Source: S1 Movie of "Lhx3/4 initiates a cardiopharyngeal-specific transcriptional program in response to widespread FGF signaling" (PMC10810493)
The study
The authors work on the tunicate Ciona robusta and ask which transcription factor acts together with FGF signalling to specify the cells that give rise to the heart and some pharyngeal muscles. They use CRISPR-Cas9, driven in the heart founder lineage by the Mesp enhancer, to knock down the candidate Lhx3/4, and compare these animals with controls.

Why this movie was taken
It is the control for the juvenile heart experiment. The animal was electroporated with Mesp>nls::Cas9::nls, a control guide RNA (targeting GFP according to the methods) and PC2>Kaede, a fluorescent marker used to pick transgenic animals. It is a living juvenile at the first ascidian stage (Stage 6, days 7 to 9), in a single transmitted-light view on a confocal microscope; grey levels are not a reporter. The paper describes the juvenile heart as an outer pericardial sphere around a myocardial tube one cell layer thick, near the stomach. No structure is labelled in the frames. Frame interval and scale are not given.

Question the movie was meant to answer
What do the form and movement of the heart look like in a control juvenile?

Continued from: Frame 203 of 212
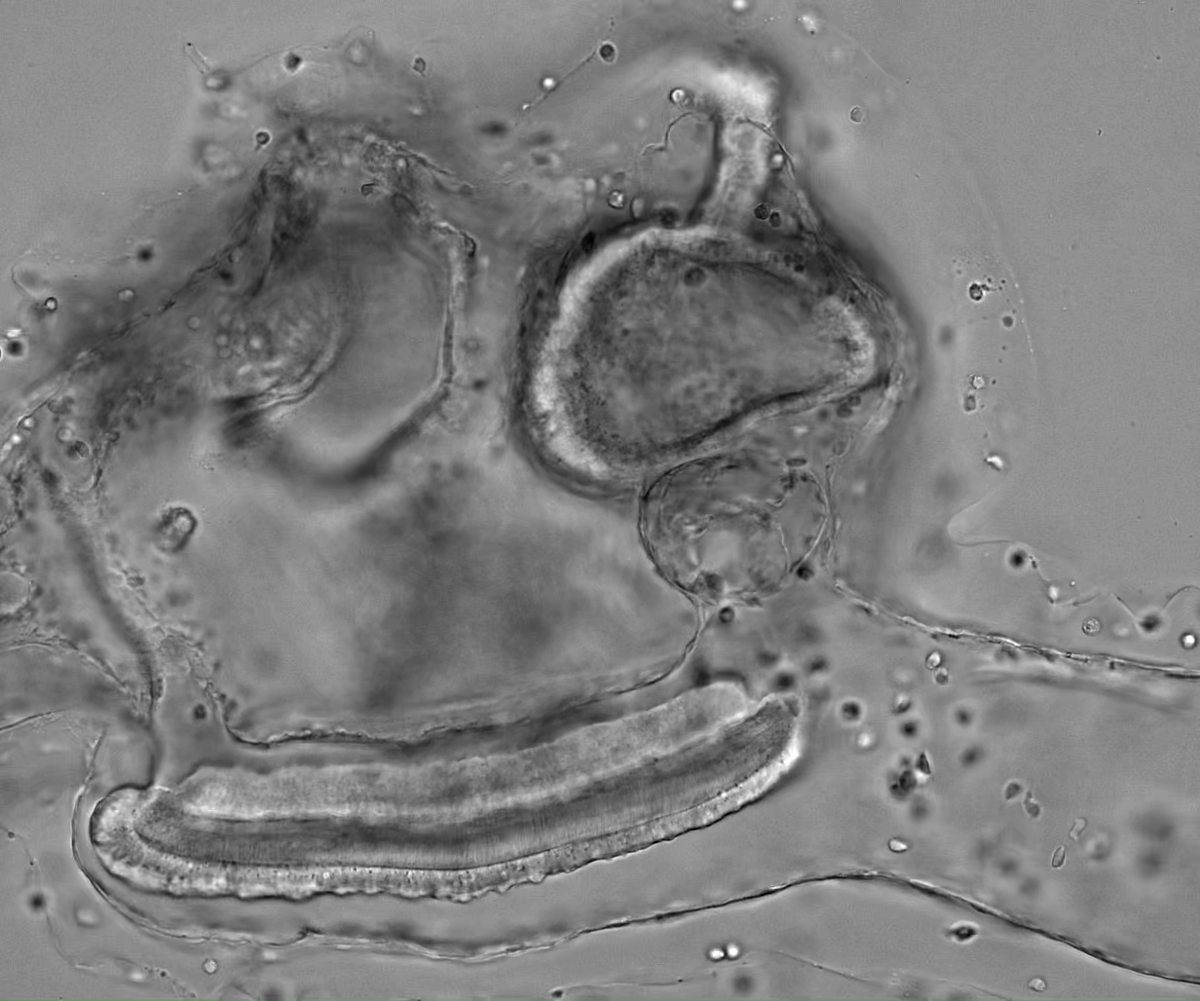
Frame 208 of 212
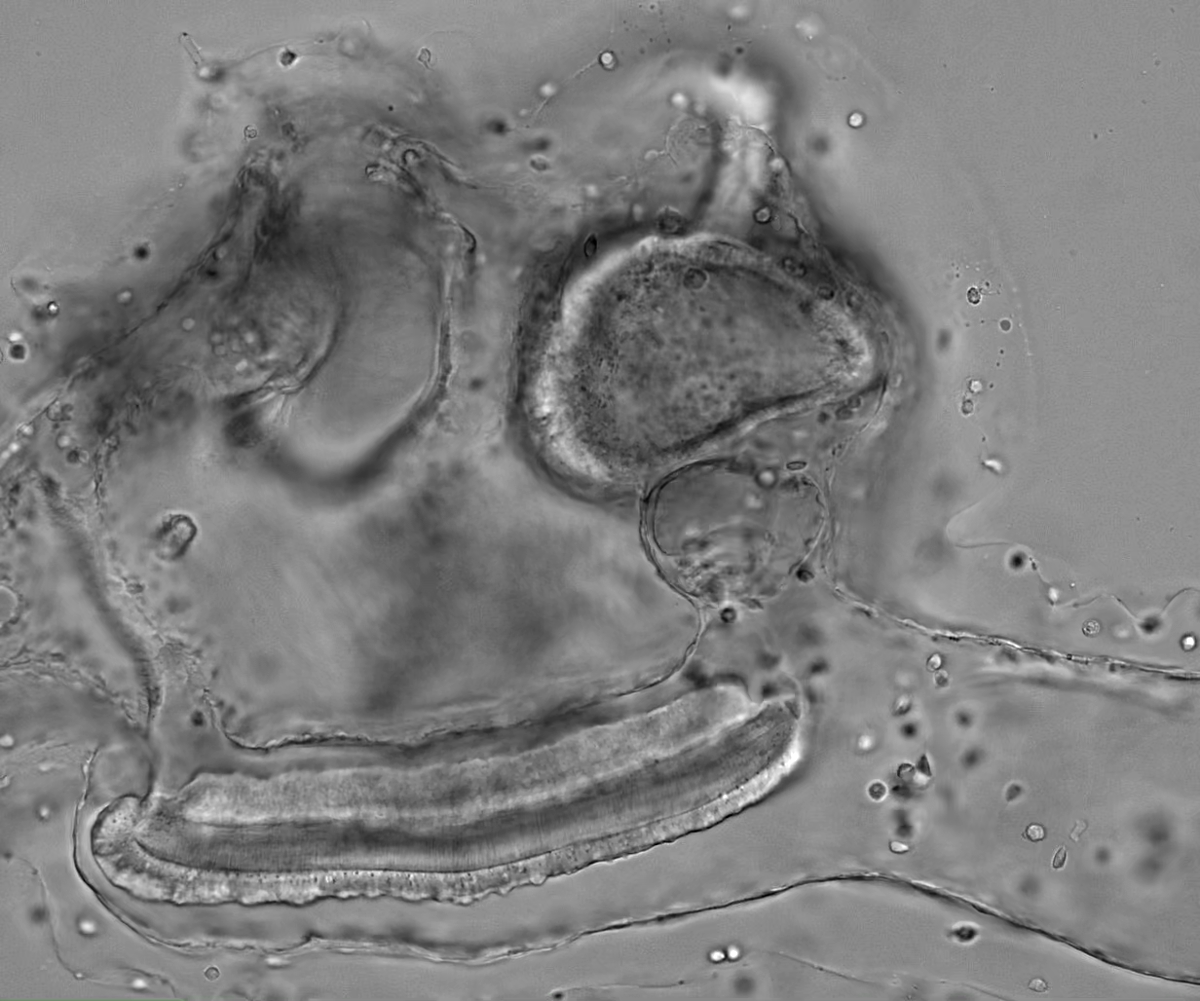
The heart starts another reversed beat while the body is nearly still. Through most of this interval the myocardium slowly relaxes from its arched shape; then, in the last frame, the wall on the endostyle side bunches while the stomach-side part is open and clear, inside an unchanged pericardium. The rest since the last beat is only about eight frames, against roughly 26 to 52 between beats before the first body contraction, so the rhythm has quickened.

Blood appears to move with the new direction. Between beats a rounded cell rises through the tube from the middle of the heart into the stomach-side part. At the current frame two cells lie close to the stomach-side end, where cells had entered when the wave ran the other way. A dark cell still waits against the opposite end, next to the endostyle.

The gill-slit edge is still smooth, with at most a faint hint of cilia across the opening, so the arrest has barely begun to lift. The stomach contents sharpen as the tilt unwinds. Stalk-base cells move in small groups, one toward the endostyle.

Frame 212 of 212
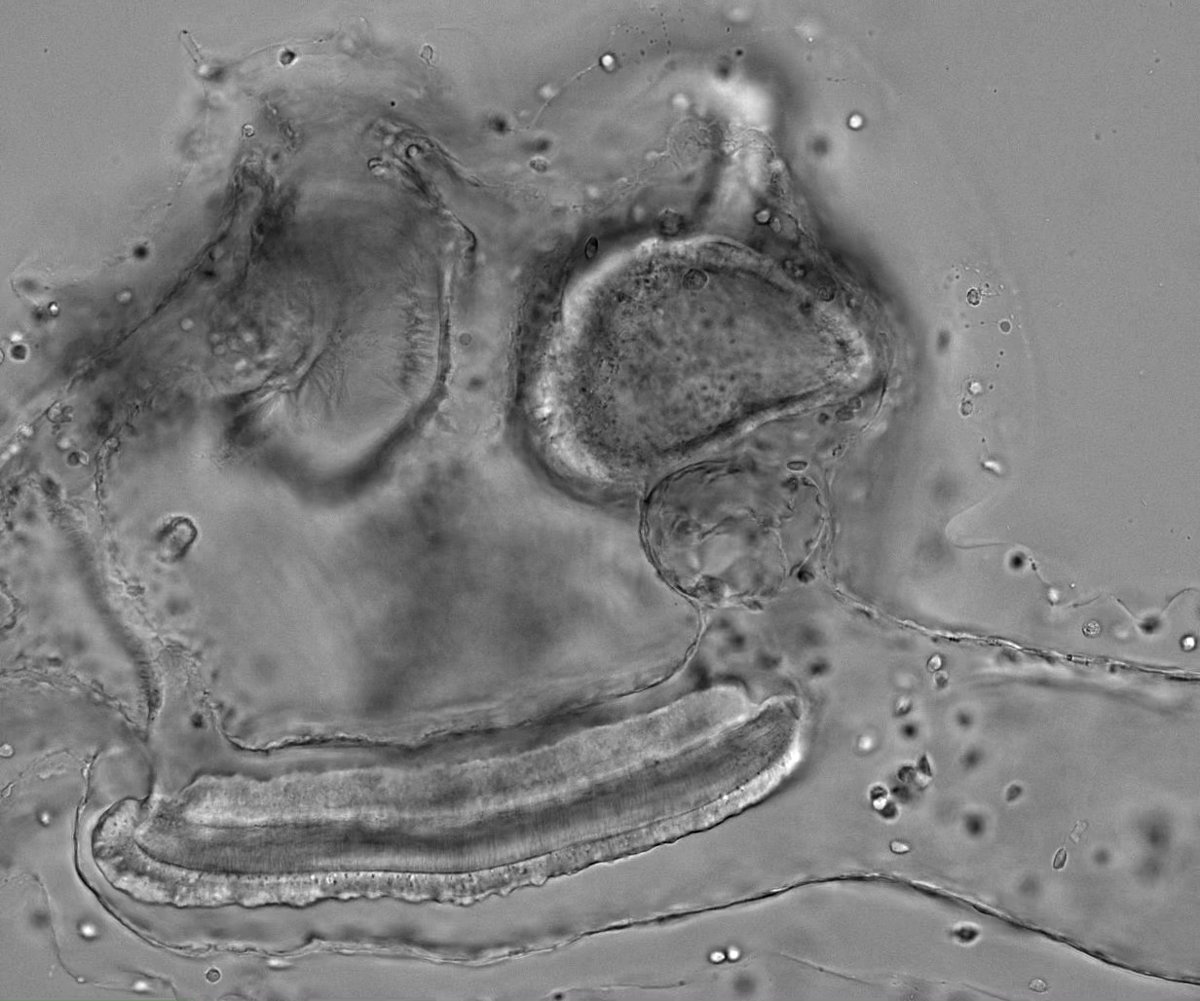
The heart completes its reversed beat with the body almost still. The wave moves from the endostyle side, which reopens, to the stomach side, where the smooth wall first pulls in from the pericardium and then crumples; over the last two frames the stomach-side folds begin to loosen. The pericardium keeps its outline. The same sequence followed the bunching during the second body contraction, so that event now looks more securely like a beat in this direction.

Blood cells agree. The cells at the stomach-side end leave the heart as the wave arrives, one showing just outside it. The dark cell that had waited below the heart vanishes at the first step, and a dark cell then appears inside the endostyle-side part. So the endostyle side is now probably the inlet and the stomach side the outlet, the reverse of the early beats.

The gill-slit cilia restart: hairs, then tufts, then a dense fringe along the stomach-facing edge. Stomach and slit rim hold their focus meanwhile, which strengthens the case for a temporary, probably nerve-driven arrest over tilt.

This control heart therefore shows a thin myocardial tube that beats intermittently inside a stable pericardium and can send its wave from either end.

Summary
The heart of this control juvenile is a thin, folded myocardial tube moving inside a stable, closed pericardium beside the stomach. Frame interval is unknown, so times are frame numbers. The heart beats eight times, starting near frames 4, 30, 80, 126, 178, 185, 200 and 208. In the first four beats the stomach-side part of the tube squeezes first and the endostyle side follows; cells appear to enter from the stomach side and leave toward the endostyle. The heart then rests for about 50 frames.

The whole body shortens toward its attached stalk twice, at 170–171 and 198–199, probably by body-wall muscle. It begins to recover within a frame each time, then slowly re-extends. Gill-slit cilia, active while the heart rests, vanish at both onsets and start to return near 178 and 209. After the first contraction the heart reverses: the beat at 178 runs from endostyle side to stomach side. The beat at 185 runs in the original direction, and those at 200 and 208 are reversed again. Gaps shorten from 26–52 frames to about 7–15.

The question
The movie answers the question largely. Form is clear: a round, closed pericardium encloses thin, folded tissue fitting a one-layer myocardial tube (frames 1, 136 and 212), though a single optical section cannot show the whole tube. Movement is clear too: a contraction wave crosses the tube in about three to four frames while the pericardium hardly changes, and it can start from either end (stomach side at 80–83 and 185–189; endostyle side at 178–182 and 208–211). The beat at 200 is less certain because the body was moving. Cells carried through the heart support both directions, but single cells are identified only by position and look. Rate in real time cannot be read. One animal gives no range of normal variation and, alone, says nothing about Lhx3/4.

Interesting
1. The heart reverses soon after each body contraction, and its beats come closer together. Pressure or stretch may excite the endostyle-side pacemaker; in other work Ciona hearts have one pacemaker at each end [PMC5715705]. I am confident of the changed wave order, but confidence in the trigger is low: there are only two contractions, and spontaneous reversal is usual in tunicates. Gentle, repeated touch during calcium imaging of the myocardium would test it.

2. Gill-slit cilia disappear at both body contractions and return afterward. Nerves may stop feeding flow while the body shortens. I am moderately confident: both losses came with tilt, but focus was steady during the second recovery. Faster imaging with tracer particles, with and without blocking nerve signals, would test this.

3. Blood cells move into the gap between heart and endostyle during both recoveries (176 and 201). In the first, they move before any beat is visible, so elastic re-expansion may draw blood through the sinuses and help fill the endostyle end of the heart. Confidence is low to moderate, since at 201 the reversed beat could also draw them in. Tracking labelled blood cells through touch-induced contractions with the heart stopped would separate the two.

